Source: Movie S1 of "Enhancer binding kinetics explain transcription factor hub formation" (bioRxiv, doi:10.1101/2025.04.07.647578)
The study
The authors use lattice light-sheet imaging of live Drosophila embryos to study local high-concentration clusters ("hubs") of the transcription factor Dorsal, whose nuclear level is graded along the dorsoventral axis, and ask how these relate to target enhancers and transcription.

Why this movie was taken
It is part of the basic description of Dorsal in nuclei at two positions in blastoderm embryos, in nuclear cycles 13 and 14, which are separated by a synchronous nuclear division. Dorsal is endogenously tagged with mNeonGreen (gray; brighter means more Dorsal). No other marker is shown and no perturbation is described. Left panel: lateral surface; right panel: ventral surface. Both are 3D renderings with equal contrast limits. The methods give volumes of 18.9 µm, planes 0.3 µm apart, with about 9.56 s between stacks. The printed clock runs from 0:12 to 50:29, apparently min:s (the unit is not printed). Scale bars 2 µm.

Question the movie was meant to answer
How is Dorsal distributed within nuclei over these two cycles, and how do the lateral and ventral surfaces compare?

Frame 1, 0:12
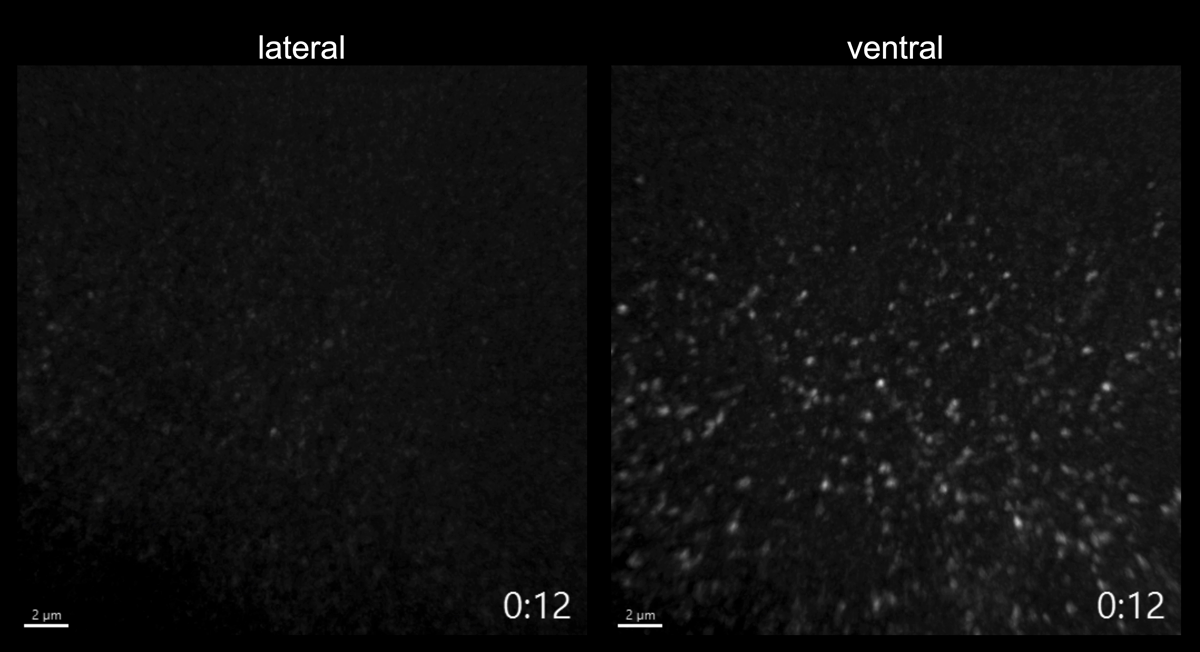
The embryo is a syncytial blastoderm, in which nuclei share one cytoplasm just beneath the surface and divide in near synchrony. In work on this pathway, ventral Toll signalling destroys Cactus, the inhibitor that holds Dorsal in the cytoplasm, and freed Dorsal enters nuclei. This produces a gradient: high nuclear Dorsal ventrally activates mesoderm genes such as *twist* and *snail*, while intermediate lateral levels support neuroectoderm genes such as *sog*. Each mitosis disperses nuclear Dorsal, so the gradient must be rebuilt by import every cycle. The movie follows tagged endogenous Dorsal through two cycles, asking how it is distributed inside nuclei and whether this differs with position.

At this moment neither surface has nuclei that stand out by Dorsal content. Ventrally, Dorsal-mNeonGreen sits in many scattered, submicron to roughly micron-sized puncta over a dim background, with no grouping into nuclear outlines; laterally there is only weak, fine-grained signal. The embryos are therefore probably in the mitosis before cycle 13 or just leaving it, before import has refilled the nuclei. Without a chromatin or envelope marker this stays an inference, and the puncta cannot yet be called nuclear hubs: they could be cytoplasmic Dorsal assemblies or even autofluorescent granules.

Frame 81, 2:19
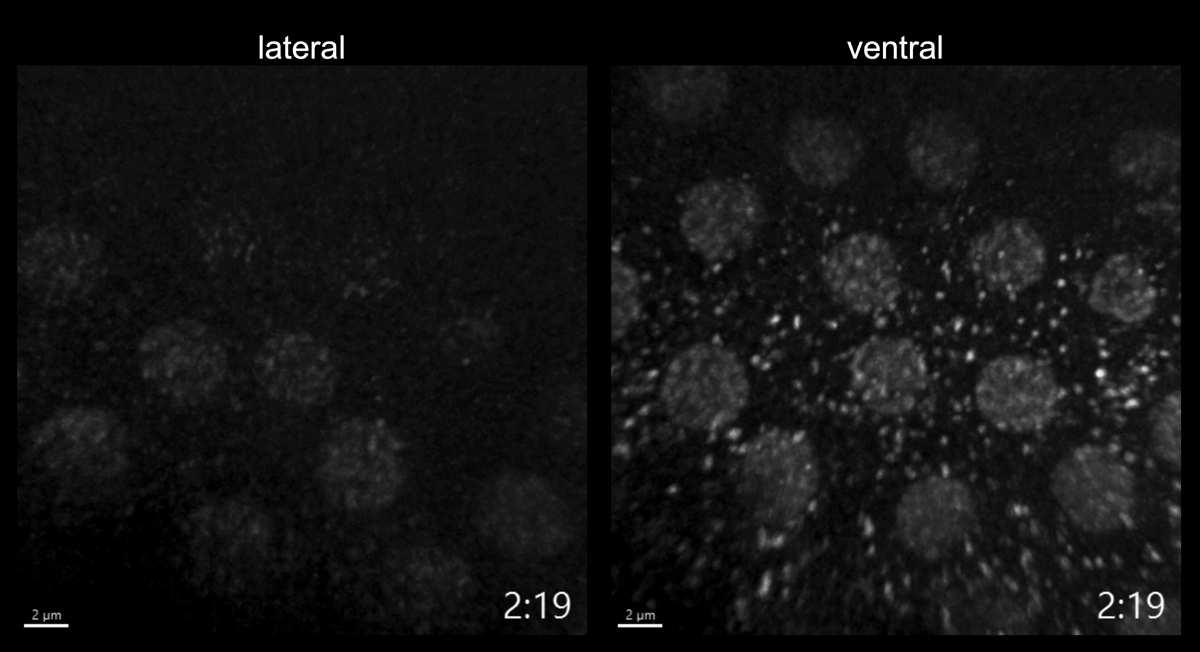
The nuclei have rebuilt their import compartments and are loading Dorsal on both surfaces, which supports the earlier inference that the embryos were leaving mitosis. Lateral nuclei show first, as very faint patches by 0:35 to 0:46; ventral ones follow around 0:58 to 1:09. Both then brighten steadily to 2:19, when ventral nuclei are about 3.6 µm across and lateral ones about 4 µm. Reassembled envelopes probably let importins concentrate Dorsal that Toll signalling has freed from Cactus. The slightly older lateral nuclei are larger yet remain dimmer, as expected if the supply of free Dorsal varies with position.

Most bright ventral puncta now lie between nuclei, so they are mainly cytoplasmic rather than Dorsal hubs; the few over nuclei could be above or below them in this rendering. They persist as nuclei fill, giving no sign that they are a store being used up. Within nuclei, Dorsal is already finely uneven on both surfaces, possibly early hubs or chromatin-shaped distribution, though noise contributes at this low signal.

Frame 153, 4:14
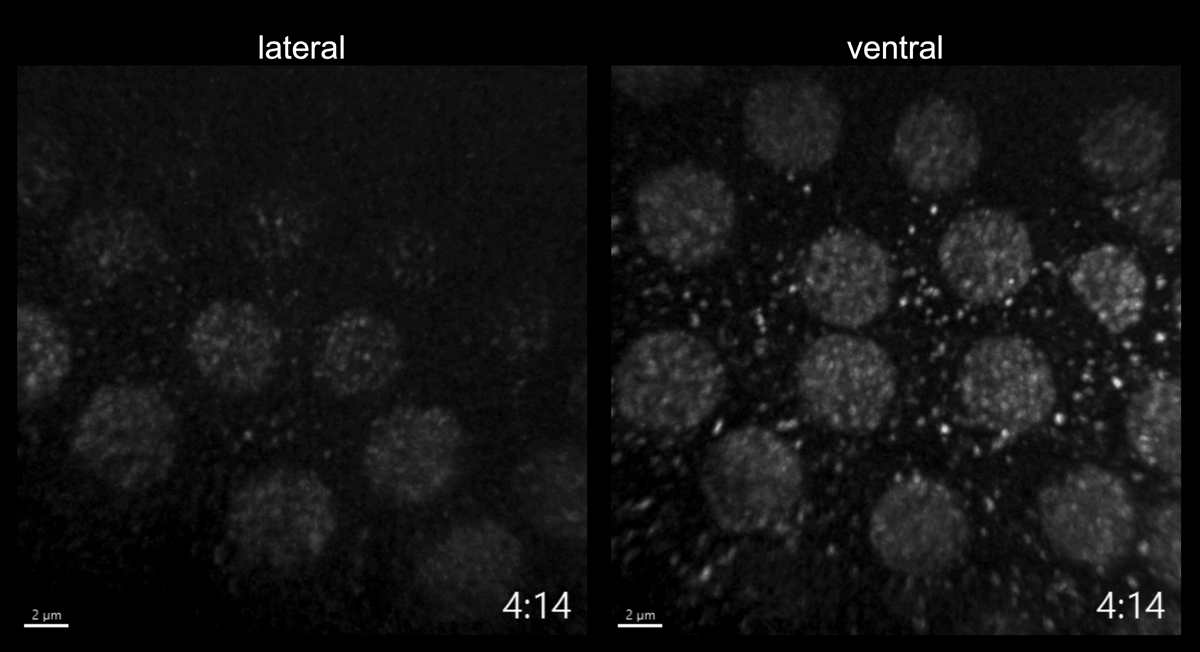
The nuclei keep importing Dorsal faster than their swelling can dilute it. Well-framed ventral nuclei widen from roughly 3.6 to 4.3 µm, nearly a doubling in volume if they are spherical, yet their Dorsal signal above the cytoplasm still rises by about 30%. Total nuclear Dorsal has therefore more than doubled in two minutes. Early interphase growth probably reflects general protein import and chromatin decondensation. Lateral nuclei also enlarge and brighten but stay dimmer, so the positional difference persists.

Inside nuclei on both surfaces, Dorsal now resolves into many small foci over a diffuse pool, more clearly than at 2:19. Their pattern changes over tens of seconds, as expected for short-lived hubs, though nuclear motion and noise also contribute.

Ventral cytoplasmic puncta stay about as dense in the shrinking space between the nuclei as they were at 2:19. This strong import therefore proceeds without visibly consuming them.

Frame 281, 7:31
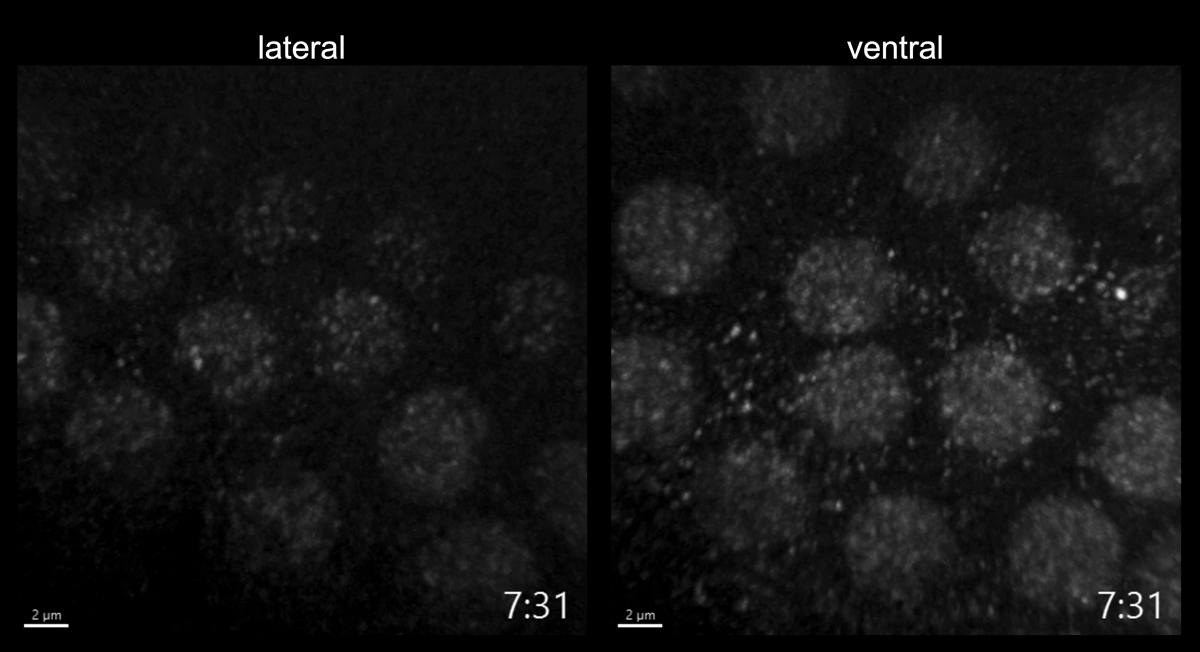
The nuclei keep swelling while their Dorsal concentration, which peaked around 3 to 4 minutes, begins to fall. Well-framed ventral nuclei widen from about 4.3 to 4.8 µm, roughly 30% more volume, while their signal above the cytoplasm drops by nearly a fifth. Total nuclear Dorsal therefore hardly changes, as if import and export now roughly balance and growth dilutes the contents; bleaching or depth could add to the dimming. The small ventral nucleus that fades from view has probably slipped out of the imaged depth, since its neighbours keep their Dorsal.

Inside nuclei, Dorsal foci keep rearranging without growing into a few large, stable bodies, which fits many short-lived hubs. In several lateral nuclei the foci stand out slightly more against a weaker diffuse pool, suggesting that Dorsal can still cluster at lower nuclear levels, though noise also roughens dim nuclei.

Bright ventral cytoplasmic puncta fall to about half their earlier density. They thin only after rapid loading has ended and without any nuclear rise, so they are unlikely to be a major source for import.

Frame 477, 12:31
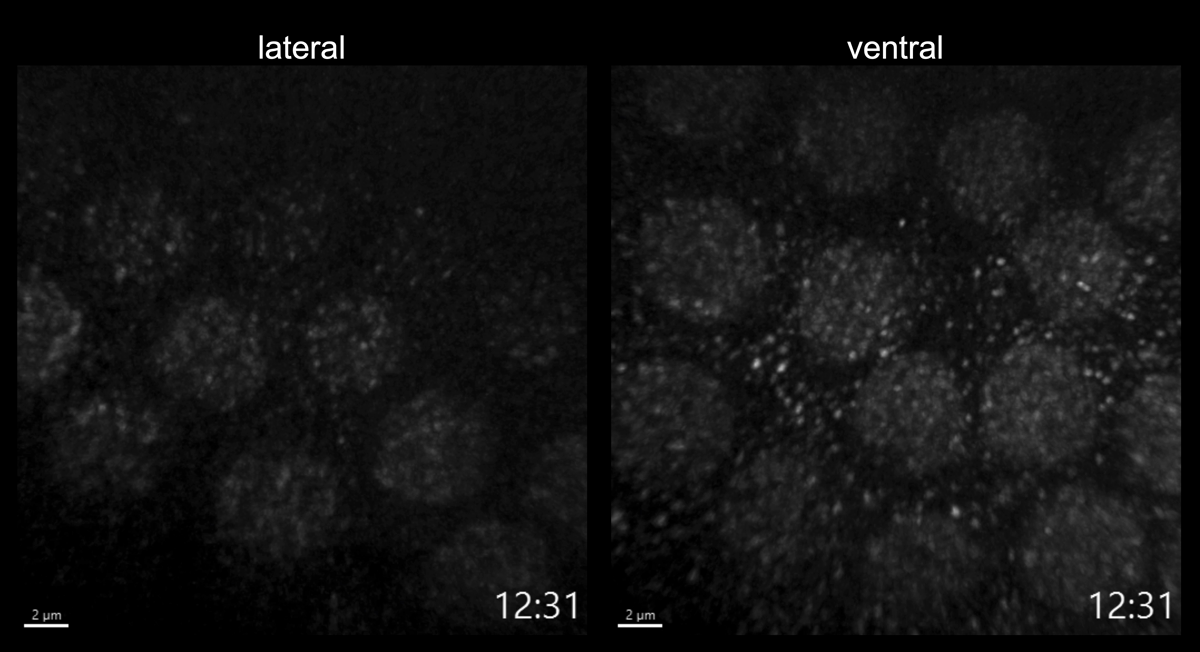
The nuclei are still in interphase 13, and their Dorsal concentration keeps falling. The clearest ventral nuclei widen from about 4.8 to 5.3 µm, roughly a third more volume if spherical, while their signal above the cytoplasm drops by about a quarter. The two nearly cancel, so dilution by growth explains the fall and total nuclear Dorsal need not have dropped; net export, bleaching or nuclei shifting in depth could still contribute. Their round outlines persist, with no sudden release of Dorsal, so the envelopes probably still hold and division has not begun.

Lateral nuclei dim much less and stay weaker than most ventral ones, so the positional difference narrows but survives. Fine Dorsal foci keep changing on both surfaces despite the lower signal, so clustering probably does not require peak nuclear levels.

Bright ventral cytoplasmic puncta stay near their reduced density, but the smaller ones partly recover and gather in some gaps between nuclei. Movement through the imaged depth could redistribute them in this way, without dissolution feeding import.

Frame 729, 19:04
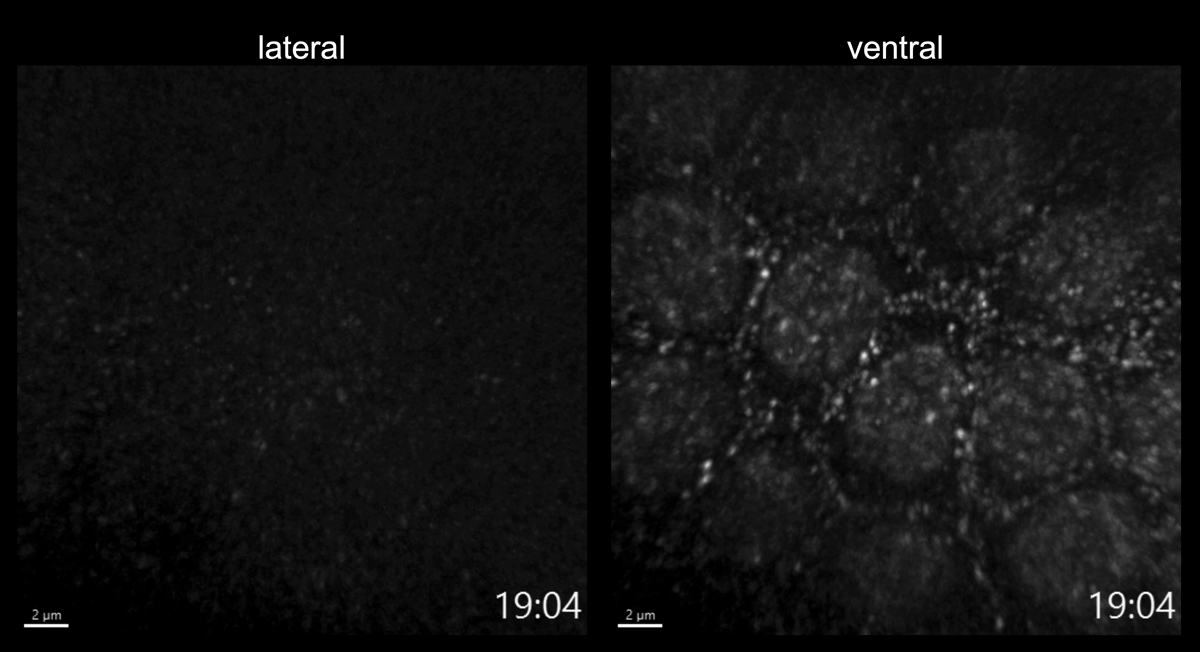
The lateral nuclei enter mitosis, while the ventral ones remain in interphase 13. Lateral Dorsal foci sharpen at 13:06 to 13:41, then dissolve first: most are lost by 14:39 while a smooth nuclear pool is still visible. That pool drains away and is essentially gone by 15:48. Chromosome condensation probably strips Dorsal from chromatin, and envelope breakdown then lets it escape into a larger cytoplasmic volume. Nuclei on one side lose their foci 20 to 30 seconds before those opposite, as in the mitotic wavefronts known to cross these embryos (PMC3813724). Bleaching or drift would less readily explain such a rapid, ordered loss. No lateral nuclei re-form by 19:04.

Ventral nuclei stay intact and grow little; their Dorsal dims until about 15:00 and then holds, with foci standing out more by 19:04. That could mean stronger clustering, early chromatin condensation or better positioning in depth. The surfaces are therefore minutes out of step, far more than a wave across one small field, so they are probably separate embryos and equal clock times no longer compare equal stages.

Ventral puncta increasingly line up in a network around nuclei, probably along membrane furrows that deepen before mitosis. Whether they are vesicles or membrane-associated Dorsal remains unclear; their near absence laterally at the same contrast argues against autofluorescent granules common to all embryos.

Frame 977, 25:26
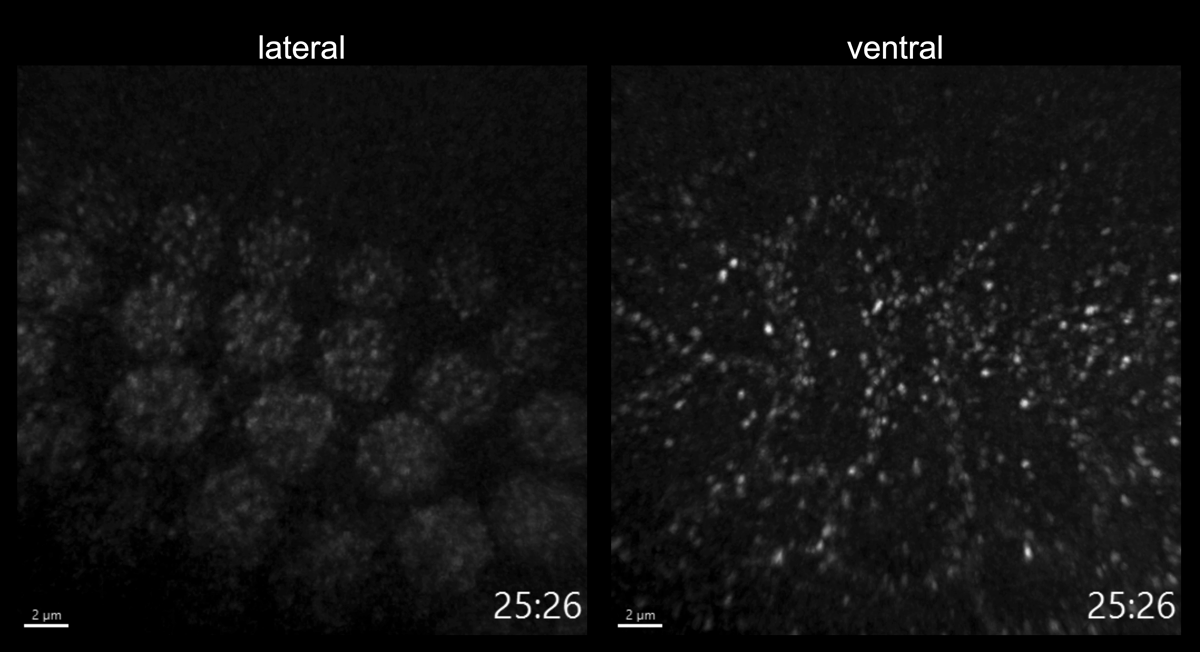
The lateral embryo has finished its division and is rebuilding nuclear Dorsal for cycle 14, while the ventral nuclei have now entered mitosis. Lateral nuclei reappear as faint patches at 19:28 to 19:39, first on the side that entered mitosis first. They are roughly 2.5 µm wide by 20:02, load Dorsal quickly until about 23:07, then swell to about 3.4 to 3.9 µm by 25:26 while dimming slightly. This repeats the import-then-growth course of cycle 13, and the recovery argues against bleaching or drift as the cause of the earlier loss. Dorsal foci are already visible around 20:25 and clear by 21:23, within about two minutes of reappearance, so clustering probably needs no long interphase to build up.

Ventral nuclei fade together, mostly between 19:28 and 21:23, and have not re-formed by 25:26. They began cycle 13 at nearly the same clock time but stayed in interphase about 20 minutes against 14, so this embryo is cycling more slowly rather than merely starting later. The sharper foci at 19:04 may have reflected chromatin beginning to condense. Ventral puncta survive this loss along the same network, so they do not depend on intact nuclei.

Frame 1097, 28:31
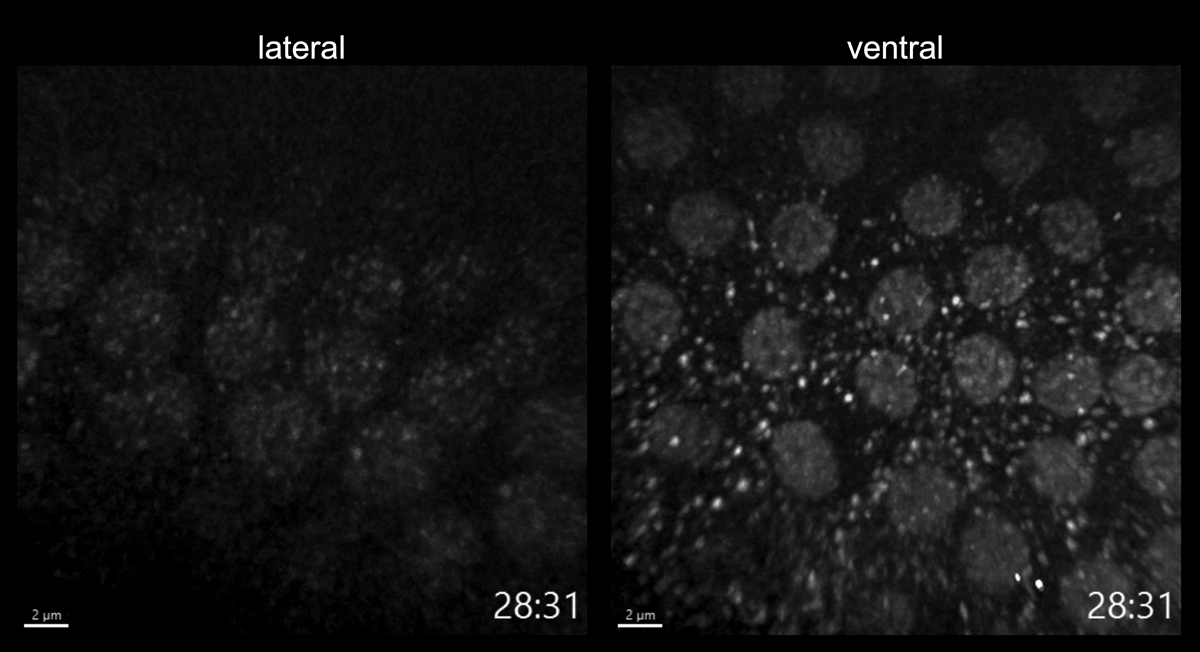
The ventral embryo has now left mitosis and is refilling its cycle-14 nuclei with Dorsal, about seven minutes after the lateral one. Faint patches are recognisable by 27:22, become distinct nuclei by 27:56, and reach roughly 3 µm with more signal by 28:31. Re-formed envelopes probably let import start almost at once. These young nuclei already outshine the lateral ones, but their Dorsal is still mostly diffuse, with only fine unevenness; the sharp bright specks over some are probably cytoplasmic puncta.

The ventral puncta's network holds until about 26:24, loosens around 26:58, and then scatters between the new nuclei. Mitotic furrows are known to retract as syncytial divisions end, so this timing supports the membrane-furrow reading.

Lateral nuclei lose diffuse Dorsal signal with little further growth, so dilution alone explains this poorly; net export, bleaching or a shift in depth could contribute. Their foci remain visible, so clustering seems to outlast this dimming.

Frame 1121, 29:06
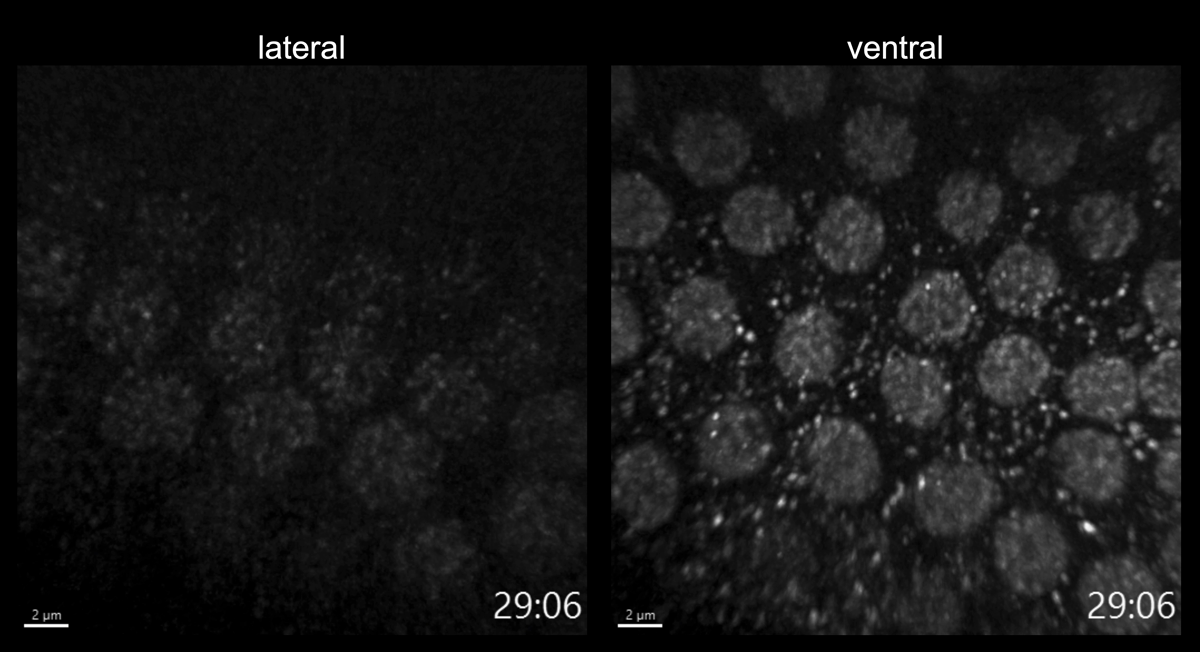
Ventral nuclei are now in the fast-import phase of early cycle 14, gaining Dorsal faster than growth can dilute it. Over 35 seconds the well-framed nuclei widen from about 3.0 to 3.3 µm, a quarter to a third more volume if spherical, yet their Dorsal signal above the cytoplasm rises by about a sixth, so total content climbs by roughly half. Their Dorsal also turns from mostly diffuse to visibly mottled, with fine foci by 29:06, under two minutes after the nuclei became recognisable. That resembles the lateral timing, so clustering probably begins during refilling, although brighter signal also makes existing unevenness easier to see.

The ventral nuclei shift together along the surface by about 1.3 to 2.2 µm, slowing to a stop around 29:06. The shift differs across the field, so sample drift alone would not explain it; post-mitotic cortical flow probably contributes, since nuclei of fly embryos are known to move collectively after division (PMC3813724). Cytoplasmic puncta stay scattered between the nuclei, with no clear change in their density.

Lateral nuclei change little, remaining dim with faint foci, and the ventral–lateral gap widens mainly through ventral loading.

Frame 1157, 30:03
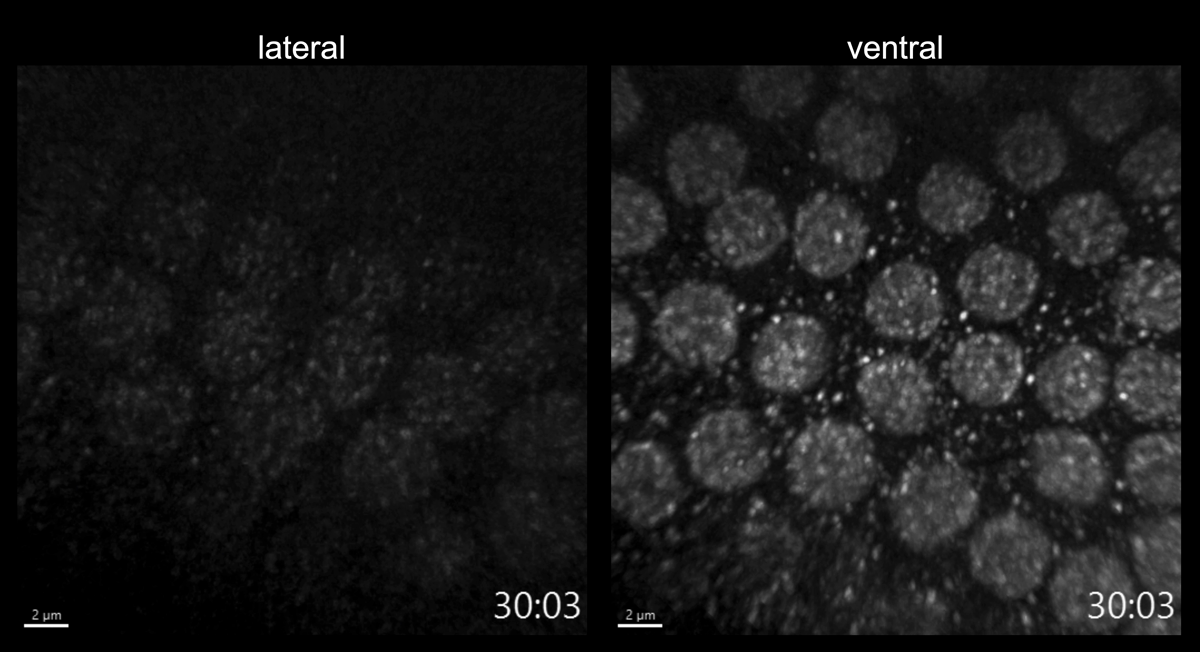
Ventral nuclei are organising newly imported Dorsal into more distinct foci while import and growth continue more slowly. The well-framed nuclei widen only from about 3.3 to 3.5 µm, and their signal above the cytoplasm rises by about a fifth, so their Dorsal content is still increasing and is near its highest concentration. By 30:03 many small foci, some much brighter than their surroundings, stand out from the diffuse pool and change between successive views. This strengthens the case for clustering during refilling, probably through Dorsal binding with chromatin and partner proteins, although better positioning in depth would also sharpen foci.

The ventral nuclei stop their earlier shift by about 29:17 and then reverse it, those on one side moving back about 1.5 µm while those opposite barely move, so they draw closer together. A back-and-forth, uneven motion fits the collective 'breathing' displacements known to follow division in this embryo (PMC3813724) better than steady drift. Fewer cytoplasmic puncta remain between them, mainly because the growing, converging nuclei leave less cytoplasm; puncta density changes little, so this is no evidence that they supply import.

Lateral nuclei stay large, dim and finely speckled, with slightly weaker outlines that flicker too much to show a new release of Dorsal.

